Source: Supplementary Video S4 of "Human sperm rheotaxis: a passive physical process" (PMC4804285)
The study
The authors film live human sperm, purified by swim-up from donated semen, in a dish of low-viscosity medium. They ask whether turning against a fluid flow involves active sensing, by measuring flagellar beating and intracellular calcium.

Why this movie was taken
It is a comparison recording, made to test the calcium imaging setup on sperm given a chemical stimulus, bourgeonal, rather than on sperm turning in flow. Sperm are loaded with the calcium dye Fluo-4 (excited at 488 nm, recorded at 520 nm; brighter when calcium rises), shown in greyscale. The methods give a 20x objective, focus about 10 µm above the dish bottom and 20 frames per second; sperm moving out of focus can also change in brightness. Single panel with black side bars; no clock, scale bar or label in the frames shown. The dose, the time of stimulation relative to the movie and the playback rate are not given here.

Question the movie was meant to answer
How do the calcium signal and the movement of sperm look after this stimulus, and can the setup follow calcium in moving cells?

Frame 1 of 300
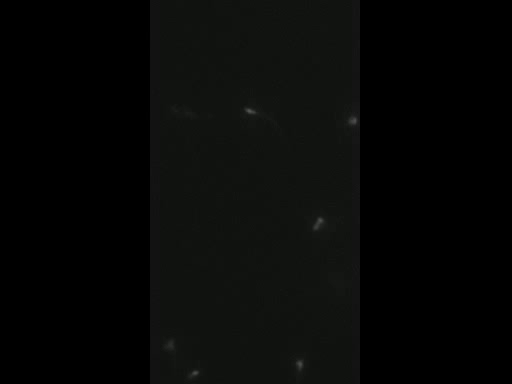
Each human sperm is a head packed with DNA, a mitochondria-rich midpiece, and a long flagellum whose dynein motors slide microtubules to drive the beat. Calcium sets the shape of that beat: when it rises in the flagellum, bending usually becomes more asymmetric and the cell turns or hyperactivates. From other work, most of this calcium enters through CatSper channels in the flagellum's principal piece, then spreads toward the head, perhaps with help from a store at the neck. Bourgeonal raises calcium in human sperm. It was first linked to the olfactory receptor OR1D2, and later work placed CatSper in the response; whether the odorant opens the channel directly or acts through OR1D2 and a G-protein pathway is still argued [PMC10528052]. The test here is whether Fluo-4 can report such a rise while the cells swim.

At this moment about six sperm carry a weak signal, mostly in the head and neck region, where there is more dye-filled cytoplasm than in the thin tail. One cell shows a faint curved flagellum behind its elongated head, and another has two bright lobes, probably head and midpiece. The low signal fits modest calcium, but Fluo-4 at one wavelength cannot separate calcium from dye loading or focus, and blurred cells are probably off the focal plane. A single frame cannot show whether bourgeonal has already acted, or which cells are swimming.

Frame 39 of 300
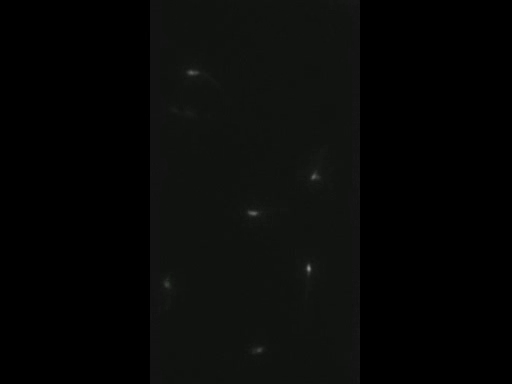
The six clearly labelled sperm are swimming progressively, so their dyneins are driving a beat that gives net thrust. Each keeps roughly its own heading: two go one way across the field, one the opposite way, two in parallel up the field and one obliquely. Currents would carry them together, so this is self-propulsion. Where a flagellum shows, it trails behind the head. None makes a sharp turn or thrashes in place, so hyperactivation is not evident. A seventh, very faint streak stays put, perhaps an immotile or stuck cell.

Fluo-4 flickers in several heads without a sustained, shared rise, so no bourgeonal response can be read yet. The flattened head probably rolls and yaws with the beat, changing its profile and focus. The two lobes I called head and midpiece come and go in that same cell, so they may instead be a head swinging within one exposure.

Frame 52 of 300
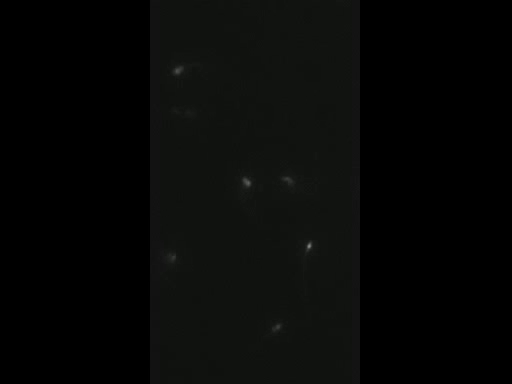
Two of the six swimming sperm are now turning, so the beat of each probably has a net bias toward one side. The central cell, which was crossing the field with its flagellum trailing straight behind, has swung by roughly a quarter turn, and its tail now points almost at right angles to its old line. Its upper neighbour also bends onto a new path, in the same sense, while the other four keep their general headings. The steady-heading description therefore no longer fits all the cells.

In the turning cells, the head shifts between compact, two-lobed and stretched outlines as the tail swings it, and both keep advancing, unlike a thrashing cell. Raised flagellar calcium could cause such asymmetry, but neither head shows a lasting Fluo-4 rise before or during its turn; the upper one even looks dimmer and more spread out, probably from motion or focus. Spontaneous steering or surface-related circling explains the turns equally well, so a bourgeonal response remains unproven.

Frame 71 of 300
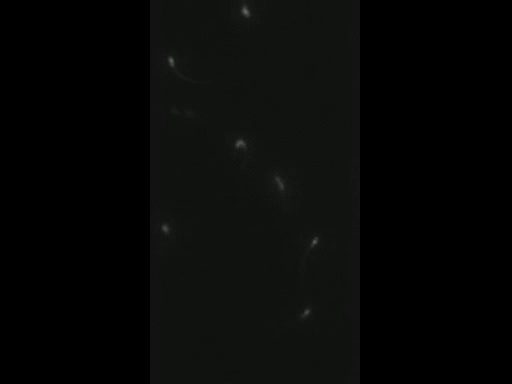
The sperm now differ in how well their beats turn into travel. The central cell has settled on its new heading after its turn and advances well, its head yawing from side to side. Its neighbour first keeps going, then swings round sharply, the tail moving to the other side of the head as the cell starts back up the field. Two others, each with a visible flagellum, pivot slowly and barely advance, so the earlier description of six progressive swimmers no longer holds. Their flagella keep a one-sided bend, which could reflect calcium-biased dynein activity, but a weak beat or a head touching the dish would also fit. A further sperm swims in from the field edge.

Fluo-4 still gives no sustained or shared rise. The central head brightens sharply while compact, then dims as it stretches and arches; probably its rolling, swinging head is being smeared or defocused, rather than calcium spiking. The two nearly stationary cells, the easiest to read, do not brighten either.

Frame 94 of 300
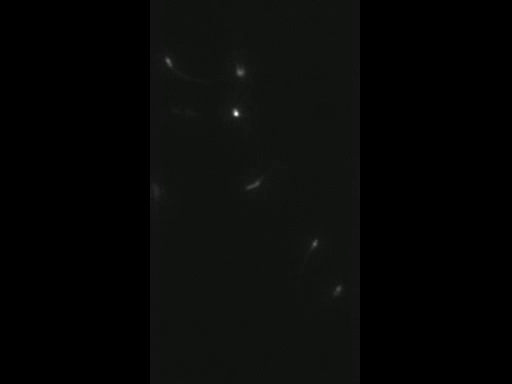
The central pair now spend much of their flagellar work on side-to-side swinging rather than travel, a pattern that resembles hyperactivation. The central cell still moves up the field, but slowly for so much yaw, its head lying along, across and oblique to its path by turns. Its neighbour doubles back and forth with little net progress, its tail appearing below, then above and to one side of the head. From other work, raised flagellar calcium produces such deep, one-sided bends. Bourgeonal is a possible cause, but spontaneous hyperactivation or contact with the dish fits too. Meanwhile the newcomer from the edge and the lowest cell swim steadily onward, so any response is not shared by all. The two nearly stationary cells still barely move.

The central head ends with a strong Fluo-4 flash, but it was dim and spread out just before and the flash coincides with a compact outline. Rolling or focus therefore probably explains it, though a brief calcium rise is possible. The stationary heads, less subject to this, show no rise.

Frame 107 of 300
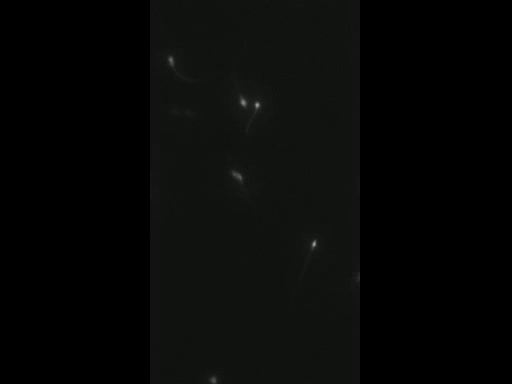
The right-hand of the two anchored sperm gives the first Fluo-4 rise that does not simply come and go. It has barely moved since it stopped about two seconds ago, yet its head signal steps up at about frame 98 and again at about frames 106-108, ending roughly half as bright again, and it holds each step. Its head also changes from a two-lobed to a more compact outline at these steps, so a roll or better focus contributes; calcium entry is the other candidate, and persistence will help decide. The upper anchored cell bends its flagellum more deeply without a matching step.

The central cell leaves its side-to-side swinging: it moves sideways, then slows with its head steady and its flagellum trailing in a shallow, changing bend. The newcomer from the edge swims steadily down to it, tail behind, until the two heads lie side by side without visibly deflecting each other. The central cell's former partner, now the sperm below this new pair, has not changed mode: after a short compact pause it again makes wide head swings while its tail switches sides, as hyperactivated sperm do. The lowest progressive cell leaves the field and another enters.

The central head's flash vanished almost at once, which fits rolling or focus. The anchored cell's rise is slower and lasting, but so far it is one cell's.

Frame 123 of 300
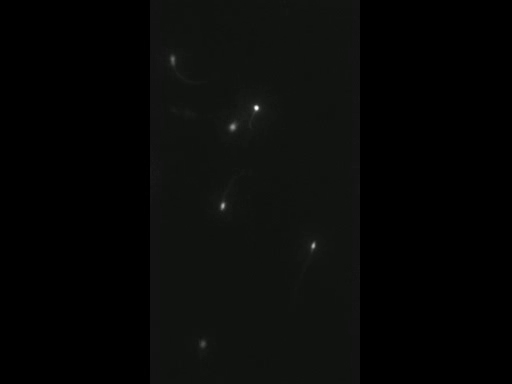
The sperm below the pair uses a deep flagellar bend to reverse course, then returns to progressive swimming. Its head folds round, the tail hooks into a loop above it, and the flagellum then straightens behind the head as the cell heads down the field. Its wide swinging has therefore given way to another mode. From other work, calcium can promote such one-sided bends, but this head is dim at the start of the turn and brightens only afterwards, so a triggering rise is not shown in the head. The brighter level then holds for the rest of this interval, at about one and a half times its swimming average, while the outline stays steady.

The central cell has almost stopped while its neighbour swims past. Its Fluo-4 signal climbs slowly, then sharply at the end in a steady head, to about twice its level as a swimmer. Motion smear explains this less well than earlier flashes, making it a good candidate for calcium entry. However, the head also looks rounder and the tail shorter and more curved, so the cell may be tilting or coming into focus; persistence will be the test. The right-hand anchored cell keeps its step and gains a little more, to about 60% above its earlier level, with little further change in outline. Three cells are thus brighter than before, out of step. The upper anchored cell changes little, and the lowest cell stays dim as it swims on.

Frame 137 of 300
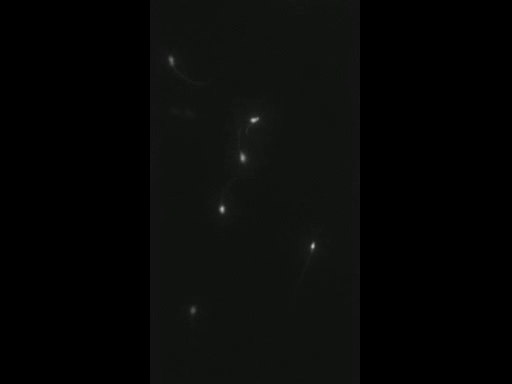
The central sperm does not hold its Fluo-4 peak, but neither does it return to its old level. The signal stays high while the head remains round, then falls by about a quarter as the head opens into a narrow, two-lobed outline with a hooked flagellum behind its broader lobe, and settles at nearly twice the level it had as a swimmer. The cell was probably tilted so that head and neck overlapped along the viewing axis, then rolled flatter, which would explain the peak; the raised level left afterwards fits a lasting calcium rise better. It drifts slowly down the field, its beat giving little thrust.

Its neighbour moves away down the field with wide yaw, its head swinging between oblique, lengthwise and crosswise before the tail trails behind again; two flashes of one to three frames interrupt its signal and leave no lasting change. The sperm below, which had just returned to progressive swimming, has almost stalled, its flagellum holding a one-sided bend while its Fluo-4 signal stays at its new, higher level. That pairing resembles calcium-biased beating, but surface contact would also fit. The right-hand anchored cell also holds its rise, and the upper one creeps up slightly. The lowest cell swims steadily on without brightening, so any response to bourgeonal is staggered and not universal.

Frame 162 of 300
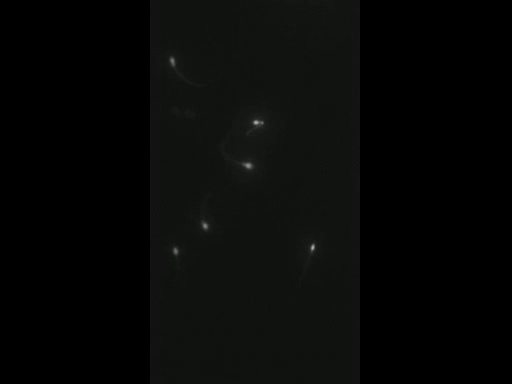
The sperm below the pair gives the closest pairing so far of a Fluo-4 rise with a change of beat. While it barely advances, its head, already raised for over a second, brightens further over several frames to a strong peak; it then turns sharply, its tail swings to one side and its signal falls over about half a second as it swims off. Calcium entry biasing the dyneins would fit that order. However, the head is most compact, and the tail nearly invisible, at the peak, so the cell may have tilted end-on or crossed the focal plane. The loss of signal with the turn fits that too.

The neighbour keeps a deep, one-sided flagellar arc and swings from heading down the field to heading across it, without a lasting rise. The central cell hardly moves, and its flagellum now appears to leave the narrow lobe and fold back beneath the head. I had placed it behind the broader lobe; the narrow lobe is probably a sharply bent neck or midpiece. Its signal holds its plateau. The lowest cell swims on unchanged. The anchored pair stay level over this interval, the right-hand one still about 60% above the level it had before its rise, so the raised signals persist in some cells while others show none.

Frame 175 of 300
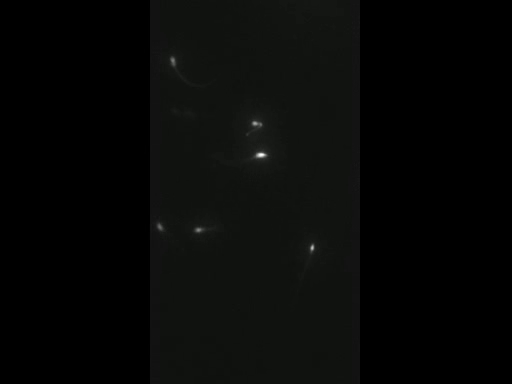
The arched-tail sperm below the central cell finishes its turn by relaxing its flagellum: the deep arc opens into a shallow trailing curve as the head moves across and slightly up the field. Its dyneins have probably returned to more balanced bending. Fluo-4 is level for the first part of the turn, then climbs from about frame 168, gaining roughly half within about 0.35 s and ending bright in a narrow, sharp head. This order argues against the rise triggering the turn. A flat head rolled edge-on and into focus would explain part of it, but the climb begins before the head sharpens and is slower than the one-frame flashes seen earlier, so calcium entry is a real candidate; persistence will tell.

The next sperm down turns about a quarter circle, with its tail disappearing as the head rounds up and then reappearing behind as the signal falls. This repeats the earlier brightening-and-turn sequence and strengthens tilting out of plane as a cause of its brief peaks.

The central cell stays folded, its flagellum now clearly continuous with the narrow lobe, supporting a sharply bent neck or midpiece that wastes thrust. The lowest cell swims up toward the edge. The anchored pair barely change, the right-hand one still on its raised plateau.

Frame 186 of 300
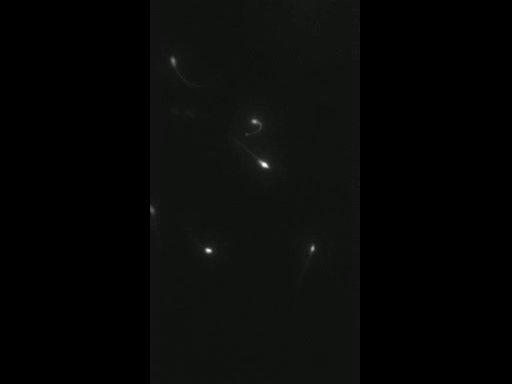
The sperm below the folded central cell turns from crossing the field to heading obliquely down it, so its beat has again become briefly one-sided. Its Fluo-4 signal dips as the head rounds up and the tail vanishes, then recovers when the head is narrow and the tail trails straight. That dip, only about 15% of the whole-head signal, fits a flat head rolling. But even at its dimmest the head stays more than 40% above its level before the climb, although it is no narrower then than it was when dim. Two things are therefore probably superimposed: a lasting rise, best explained by calcium, and a smaller ripple from rolling and focus.

The next sperm down makes a rapid half-turn, its tail swinging round behind it. It is dim throughout and flashes only afterwards, when compact, so the brightening that preceded its earlier turn is not a consistent trigger.

The central cell unfolds its flagellum into a smooth hook but still barely travels. The narrow lobe I called a sharply bent neck or midpiece was therefore probably a tight bend seen in projection, not a fixed kink. The anchored pair stay level over this interval, so the new rise belongs to this one cell and is not a change in the lamp.

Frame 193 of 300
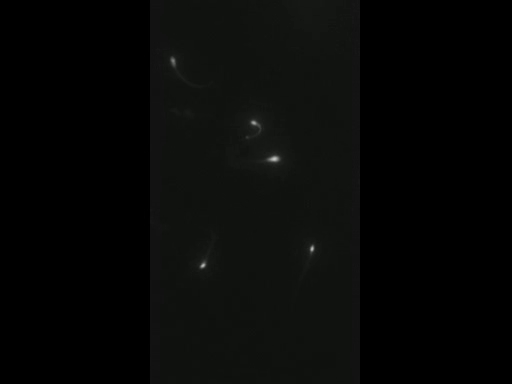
The sperm below the central cell reverses its last turn: after swinging obliquely down the field, it now swings back to cross the field and head slightly upward. Its flagellar bias seems to alternate sides, which fits rolling or broad yaw better than a fixed, calcium-held bend. Its Fluo-4 signal is high while the head is narrow, then drops by about 15% as the head broadens and the tail swings round. If each movie frame is one recorded frame, most of that drop takes about 100 ms, far faster than the human sperm calcium transients of a minute or two reported in other work [PMC10266451]. A flat head rolling from edge-on to face-on explains the drop better. The level it drops to is still well above the one this cell had before its climb, so the lasting rise remains beneath the ripple.

The next sperm down is bright while round and nearly tailless, then dims as it lengthens and swims obliquely away with its tail behind, again as expected for tilting. The central cell keeps its hook, slightly more open, and barely drifts. The anchored pair stay level, neither adding to nor losing earlier gains.

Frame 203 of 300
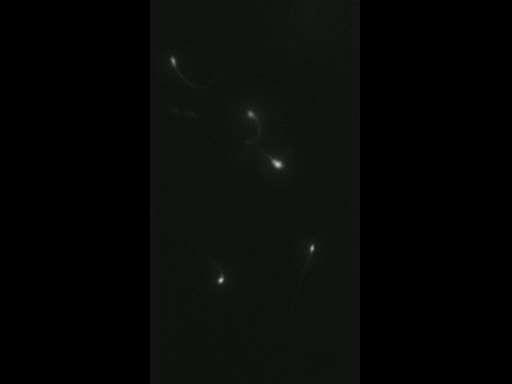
The central sperm's hook proves to be part of an active, lopsided beat rather than a locked bend. Its flagellum opens, tightens again and then relaxes into a wide arc, always curving to the same side, so its dyneins are still cycling around a biased mean curvature. With the wider arc the head shifts up the field, suggesting that less thrust is being wasted. Its Fluo-4 signal falls as the bend relaxes, as declining calcium would predict, but head and tail both blur, so a shift out of focus fits as well.

The sperm below it swings down the field again, so alternating yaw is now more likely than separate turns. It stays bright for several frames while narrow and dims only modestly as it broadens, never returning to the level it had before its climb. The next sperm down dims while its head swings round, then brightens once compact, even as it advances steadily; for this cell that again favours rolling or focus. The anchored pair stay nearly level, the right-hand one fading by a few per cent from its plateau.

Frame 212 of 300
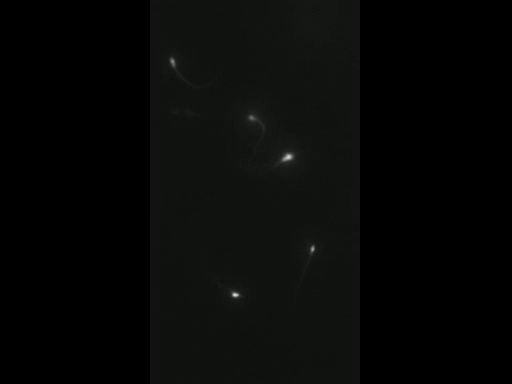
The sperm below the central cell completes another half of its side-to-side yaw, which strengthens alternating yaw over separate turns: its head points down across the field, then swings through about 55 degrees to point up, while the cell makes modest headway. Fluo-4 is brightest when the head is narrow and the tail straight, drops as the head broadens in mid-swing, and partly recovers once it narrows again. A flat head rolling with the beat explains this repeated ripple better than calcium entering and being cleared within a few frames; the raised level under the ripple persists. The next sperm down also dims in mid-swing, then brightens when compact, still advancing obliquely; the anchored pair stay level, so a lamp flicker is unlikely.

The central cell opens its arc further, its distal flagellum sweeping outward and its head rotating, but the bend keeps its side. It drifts back slightly, so the upward shift I read as better thrust did not last. Its head signal remains low, though the head is also blurred, so it gives no sign that a calcium rise maintains this bend and cannot rule one out.

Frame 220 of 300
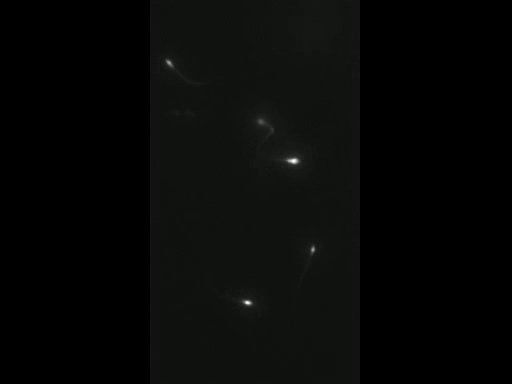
The central sperm tightens its lopsided bend again: its wide arc folds into a sharp hook, still curving to the same side, while the head slides slowly across and slightly down the field. Fluo-4 does not rise with this bend. The head dims and blurs while the bend's apex stays crisp, so the head has probably tilted out of the focal plane, and its signal cannot exclude a small calcium change in the flagellum.

The sperm below peaks in brightness while narrow with a straight tail, then swings from pointing up across the field to nearly straight across. It stays bright as it broadens, so outline alone does not set its signal. The next sperm down dims as it swings round and recovers within about seven frames while advancing, which favours rolling.

The upper anchored cell is not silent: as its head pivots and its flagellar arc opens, its signal climbs over about five frames to a peak near frame 217, some 15% higher for the whole head and more at its brightest point, then begins to fall. A brief calcium rise with a flagellar movement would fit, but so would the head rolling as it pivots. The right-hand anchored cell shows no such peak.

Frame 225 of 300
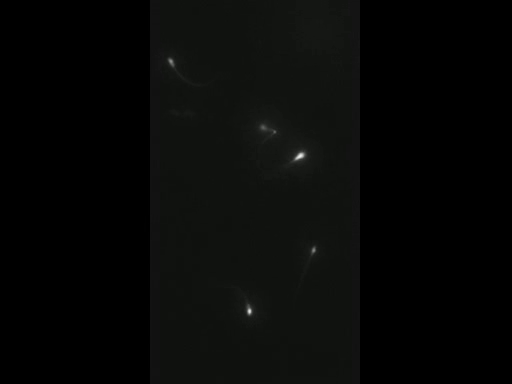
The lowest free-swimming sperm makes a fast steering movement: its head swings about a quarter turn, from across the field to down it, mostly within two frames, while the distal tail still lies toward its old path. A transient bend near the head would produce this. Fluo-4 dips as the head rounds up in mid-turn and recovers afterwards, so again no calcium rise precedes the turn.

The sperm above it swings back up across the field, adding another stroke to its alternating yaw. It dims only modestly as its head briefly broadens, and otherwise stays bright. The same cell carried less than half this signal when it entered the field, and dye content cannot change that fast, so raised calcium probably adds to the effects of rolling and focus.

The central cell tightens its hook further, and a small bright spot persists at the apex. The flagellum probably dips along the viewing axis there, stacking dye in depth; retained cytoplasm or locally raised calcium is possible, but its head stays dim. The upper anchored cell's brief peak fades as its head pivots back, and the right-hand one dims slightly.

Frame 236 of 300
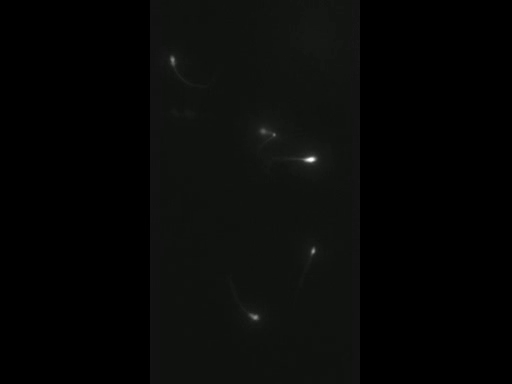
The lowest free-swimming sperm swings its head back across the field within about two frames, so the fast steering I described last time was probably one stroke of a wide yaw, not a lasting turn. Its Fluo-4 signal falls abruptly with that swing, just as a long, curved flagellum comes into view. The cell has probably rolled flatter into the focal plane, since calcium clearance would be unusually fast.

The sperm below the central cell swings from pointing obliquely up to straight across while advancing, its tail ending nearly straight. It dims slightly in mid-swing but stays bright throughout, keeping the raised level it has held since its climb.

The central cell now holds its hook almost unchanged and drifts slightly. The bright spot stays at the same distance behind the head, perhaps near the end of the midpiece, so the bend is not travelling tailward like a normal beat wave. A locally stalled bend or retained cytoplasm would fit. The upper anchored head pivots slightly at a steady signal, and the right-hand one regains a little of its recent dip; both remain brighter than when they first stopped.

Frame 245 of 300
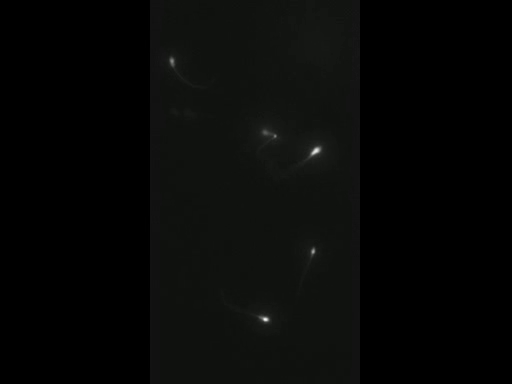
The sperm below the central cell turns its head upward by passing a bend back along its flagellum. Its tail starts nearly straight, curves just behind the head while the distal part keeps its old line, then forms a broad arc with its turning point farther back as the head swings by about 40 degrees. Dynein activity is probably moving tailward in sequence, though 20 frames per second could miss faster beats. Fluo-4 fades as the head broadens and stays below its starting level, so no calcium rise precedes this stroke; it acts on a background that is already raised.

The lowest swimmer does much the same as it advances across the field: its deep arc straightens near the head, leaving the curve near the tip. Its head brightens only as it narrows, after straightening has begun, which again favours rolling.

The central cell's bend and bright spot stay the same distance from its head, strengthening a locally stalled bend. The upper anchored cell lifts its tail tip, so its flagellum still moves. Its signal is steady, and the right-hand one regains about a tenth as it recovers from its dip.

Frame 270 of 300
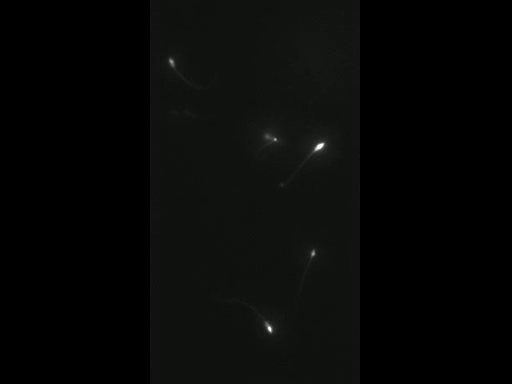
The sperm below the central cell shifts from yawing to near stillness. Its head narrows as its curved flagellum straightens, leaving only a short curl at the tip, and from about frame 257 it barely advances or bends. Its dyneins are probably producing little sustained bending, through a pause or contact with the dish. Fluo-4 rises as the head sharpens, then stays high, on top of a level already well above the one it swam in with. Raised calcium can suppress beating in some sperm, so calcium-linked quiescence is possible. But the outline holds too, and the whole tail becomes visible, so a cell lying flat in the focal plane would also look brighter at this last step.

The lowest swimmer bends near its head and turns steeply down the field, gradually and with little headway. It dims during the turn and brightens only late, as its head narrows, so no calcium rise precedes it. The central cell's spot persists, but its head now appears closer, probably tilting further, so that separation is not fixed in projection. The upper anchored head continues a slow upward creep, while the right-hand one wavers on its raised level.

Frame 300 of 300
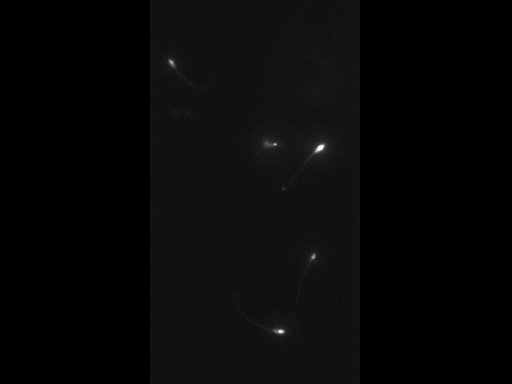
The lowest swimmer swings its head from steeply down the field to straight across it by passing one bend tailward and starting the opposite one. Its flagellum first straightens behind the head while the old curve moves toward the tip, then a new arc forms nearer the head, as expected when dynein activity switches sides. Its earlier steep turn was therefore probably half of a slow yaw. Fluo-4 drops as the head broadens into two lobes and returns only once it narrows, again favouring rolling.

The sperm below the central cell stays nearly still and bright, even as its head becomes slightly fuller. It ends at about three times the signal it entered with, probably more because its head is at the top of the display range. Calcium-linked quiescence remains possible, as does a well-focused cell in contact with the dish. The central cell folds its hairpin tighter, with its bright spot intact. The upper anchored head gains a few per cent more.

The setup thus follows Fluo-4 in moving sperm. All five cells still in view end brighter than they began, by roughly one and a half to three times, but each rose at its own time, so the effect is cell by cell and not one synchronous response. Raised calcium after bourgeonal is the simplest reading, though focus helps in some cells and the moment of stimulation is unknown.

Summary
Sperm swim because dyneins bend the flagellum, and calcium, known from other work to enter mainly through CatSper, can make those bends deeper and more one-sided. At 20 frames per second the movie would last about 15 s, if no frames were dropped. Around frame 39 (2 s), six dim cells swam progressively. By about frame 55 (2.8 s) two had stopped and became anchored. The central cell and its first neighbour swung deeply from side to side until about frames 97 and 110 (4.9 and 5.5 s), as hyperactivated sperm do; a newcomer from the edge then took the neighbour's place. Lasting Fluo-4 rises appeared cell by cell: the right-hand anchored cell in two steps (frames 98–108), the central cell from about frame 98, with a peak near 124, the sperm below for about 2 s from frame 113, and the newcomer from frame 168. The upper anchored cell crept up from about frame 80. Brief flashes and ripples that followed head outline rode on top. The central cell kept a lopsided bend, and the newcomer lay nearly still and bright from frame 257 (13 s).

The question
The movie answers it largely. The setup follows Fluo-4 in moving heads, and often in flagella (frames 107, 186, 300). All five cells that remained to the end finished about 1.4 to 3 times brighter than they began, whereas three that only crossed the field (leaving by about frames 94, 103 and 186) hardly changed. The faint stationary streak did not brighten, so lamp or gain drift is unlikely. In the companion calcium movie of sperm turning in flow, 20 cells followed for at least 70 frames ended at 0.7 to 1.2 times their starting signal. Together with lost travel and deep, slow bends, this supports a staggered calcium response with hyperactivation-like movement. Two cautions remain. The brightening cells were also slowing or settling, and some heads sharpened as they brightened, so focus contributes; the newcomer's signal, however, stayed raised when its head was as broad as before. And without the stimulus time or an unstimulated still-water control, bourgeonal is the likely cause, not a proven one.

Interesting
First, the beat changed before the head signal in three cells: the right-hand anchored cell stopped about 2 s before its rise, the central cell swung deeply over a second before, and the newcomer slowed about 2 s before. In other work on Fluo-4-loaded human sperm, most signal comes from the head and neck although oscillations begin in the flagellum, and calcium spikes accompany switches of swimming mode [PMC8812456]. Flagellar calcium leading head calcium would fit; so would settling on the dish. I am confident of the order, not its cause. Fast imaging of flagellum and head together would test it.

Second, a compact Fluo-4 spot marks the central cell's bend from frame 220 and outshines its blurred head at frame 300. It could be retained cytoplasm, local calcium or a flagellum seen end-on. I am confident of the spot, not its cause. A ratiometric dye with fast focal stacks and a midpiece marker would separate these.

Third, the newcomer becomes nearly still while staying bright (frames 257–300). This could be calcium-linked quiescence, or a cell lying flat on the dish; heavy dye loading alone cannot explain it, because the same cell was dim when it arrived. Confidence in raised calcium is moderate, in calcium stopping the beat low. Ratiometric imaging, a CatSper inhibitor and a non-stick surface would test it.

